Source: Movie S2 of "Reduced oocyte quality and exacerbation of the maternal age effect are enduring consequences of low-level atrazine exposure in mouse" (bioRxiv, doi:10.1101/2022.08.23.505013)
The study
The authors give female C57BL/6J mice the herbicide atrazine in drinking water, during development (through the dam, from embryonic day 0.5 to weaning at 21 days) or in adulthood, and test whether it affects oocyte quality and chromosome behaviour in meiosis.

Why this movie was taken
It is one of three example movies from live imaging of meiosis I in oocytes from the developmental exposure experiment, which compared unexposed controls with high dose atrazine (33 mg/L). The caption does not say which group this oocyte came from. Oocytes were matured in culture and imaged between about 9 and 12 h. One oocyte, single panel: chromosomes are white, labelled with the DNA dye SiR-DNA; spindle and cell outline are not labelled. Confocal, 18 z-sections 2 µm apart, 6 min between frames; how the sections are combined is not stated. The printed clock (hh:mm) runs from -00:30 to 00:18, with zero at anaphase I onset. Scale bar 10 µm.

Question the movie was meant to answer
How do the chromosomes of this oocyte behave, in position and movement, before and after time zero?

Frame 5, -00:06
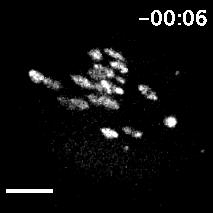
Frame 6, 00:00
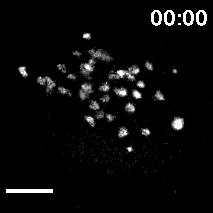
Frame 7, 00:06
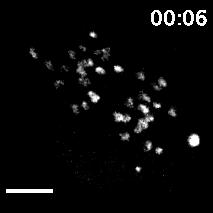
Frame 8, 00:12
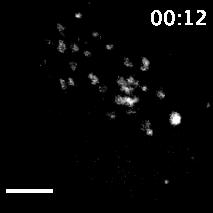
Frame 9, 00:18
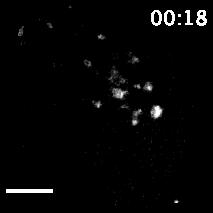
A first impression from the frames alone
The round bivalent stays compact after separase has acted, so its homologues may still be linked as well as co-directed. Frames: when nearly all other bodies split at 00:00, the round body stays whole, and it remains one bright mass to 00:18 with only a dim shoulder at the end. Knowledge: same-pole (syntelic) attachment alone explains why two homologues travel together, but cutting arm cohesin should still free them to slide or splay apart. Inference: staying tightly round for 18 min suggests a residual link (uncut cohesin, catenated DNA, several crossovers) or co-linear pulling of two homologues stacked in depth. These are different faults: attachment error versus failure of resolution. The notes consider attachment only.

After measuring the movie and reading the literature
Undivided chromosome pair: joined or merely adjacent?
In one filmed mouse egg cell, one chromosome pair stays a single round lump after the other visible pairs separate, but the flattened, overexposed movie cannot tell whether its two halves are still tied together or just lying close together.

What cannot be run comes first: single z-sections, kinetochores, REC8 and a spread of this egg are all missing, so whether the pair is tied or merely adjacent is untested. The evidence is 1 body in 1 oocyte.

When homologous chromosomes part at anaphase I, cutting of arm cohesin removes the tie and the spindle supplies the pull. The first reader noticed a round body that does not part, and argued that its compactness hints at an uncut tie.

The observation is right. The body is the size of a bivalent before anaphase (123-146 px) and keeps size and roundness at 00:00 and 00:06 (132 and 135 px, ratio 0.90), with slow elongation and dimming later. Meanwhile the median body elsewhere falls from 124 to 61 and 40 px, so splitting is detectable. The file runs to 00:30, where the body is still one mass, dimmer and uneven; because other chromatin fades too, this is not proof of splaying. A two-blob model gains no support after time zero.

The inference is not settled. Compactness separates tied from untied only if something pulls the homologues apart. Here the body is already off the plate and unstretched, about 11 µm beyond the trailing group at anaphase. With both homologues facing one pole, which is inferred, cutting the tie would leave them where they were.

Some measurements go against this adjacency reading. The body is 3.3 and 4.6 times as bright as a median dyad at 00:00 and 00:06. Pairs of measured dyads never reproduce it at native brightness (0 of 2,400), and at most about 20% do when brightened 2.5-4 times and within about 1 µm. Fading and focus explain part of this, but it mildly favours an intact bivalent, so I lowered adjacency to 0.60.

The source arrows this body in Figure 3C at -12, 0, 6 and 18 min and calls it nondisjunction. It explains nondisjunction generally by weakened cohesion and co-oriented univalents, a route not visible here. Its aneuploid metaphase II example has 21 separate dyads, from another egg.

Live nondisjunction in mouse oocytes is known (PMC4507009), and excess cohesion is a published cause of poor resolution in juveniles (PMC13192740). The dye, at the concentration used, entangles mitotic chromosomes.

Neither other movie shows such a body (0 of 2), but one is normal and both are crowded.

Conclusion: a real, already reported nondisjunction. The only new part, a lasting link, remains a possibility at about 0.15.

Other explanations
1. Residual cohesin or chiasma link (the reader's idea), about 0.13. For: preserved shape and brightness for 18 min; dyad pairs need added brightness to imitate it; PMC13192740 ties excess cohesion to nondisjunction in juveniles. Against: the other resolvable pairs split within one 6-min interval; the source finds slightly less REC8 after atrazine, though this oocyte's group is unknown.
2. DNA entanglement from the dye, about 0.08. For: PMC10509460 shows 100 nM SiR-DNA plus light entangles mitotic chromosomes, the source used 100 nM and blames the dye for baseline errors. Against: that phenotype is bridges under pulling; none is seen here.
3. Homologues separated in depth, hidden by flattening and clipping, about 0.10. For: late bright and dim halves. Against: everything fades then.
4. Two prematurely separated univalents moving together (the source's general route), about 0.05. No two bodies are seen before time zero, but the same resolution limit applies.
5. Not a bivalent, about 0.04. Its size is that of a bivalent and it ends beside the trailing set.

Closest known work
Nearest: PMC4507009 (passages read). Same: 4:0 homologue nondisjunction seen live in mouse oocytes (4/20 errors in aged BDF1), with 15-20% of all errors not preceded by bivalent separation. Differs: aged mice, kinetochores labelled, no claim about a lasting link in the passages read.
PMC13192740 (passages read; 2026 preprint): excess cohesion in juvenile oocytes, lagging and nondisjunction, inferred poor resolution of homologue connections; errors reduced by less REC8, lagging by more separase activity. Same mechanism as the reader's; differs in age and in lacking this single polar bivalent.
PMC8629431 (passages read): oocytes without separase cleavage activity keep bivalents after MI; genetic and general.
PMC10509460 (passages read): SiR-DNA entanglement, human mitotic cells.
PMC3898714 (passages read): MI proceeds despite rare misaligned bivalents.
PMC8013787 (passages read): sister centromeres separate in nocodazole, but at meiosis II.
PMC3220673, PMC3816256 (passages read): background only.
Left as new: only the untested suggestion that this one bivalent was also unresolved.

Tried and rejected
Intensity halving at 00:00: it does not halve (22.4k to 23.9k), but two free homologues in one place would not halve either, and the core is saturated.
Two-blob fit for a hidden split: no added support after time zero.
Late dim side as splaying: rejected as proof, since all chromatin fades over the same frames.
My first reading of the simulation, that dyads up to 1.7 µm apart would pass as this body, was too wide: they are not split at that distance but are clearly elongated (median ratio about 0.5). Corrected to about 1 µm.
Limits of the simulation: flat templates only, brightness gain free.
Repeated frames: consecutive differences of 10.8-13.2 grey levels through frame 7 exclude duplicates there.

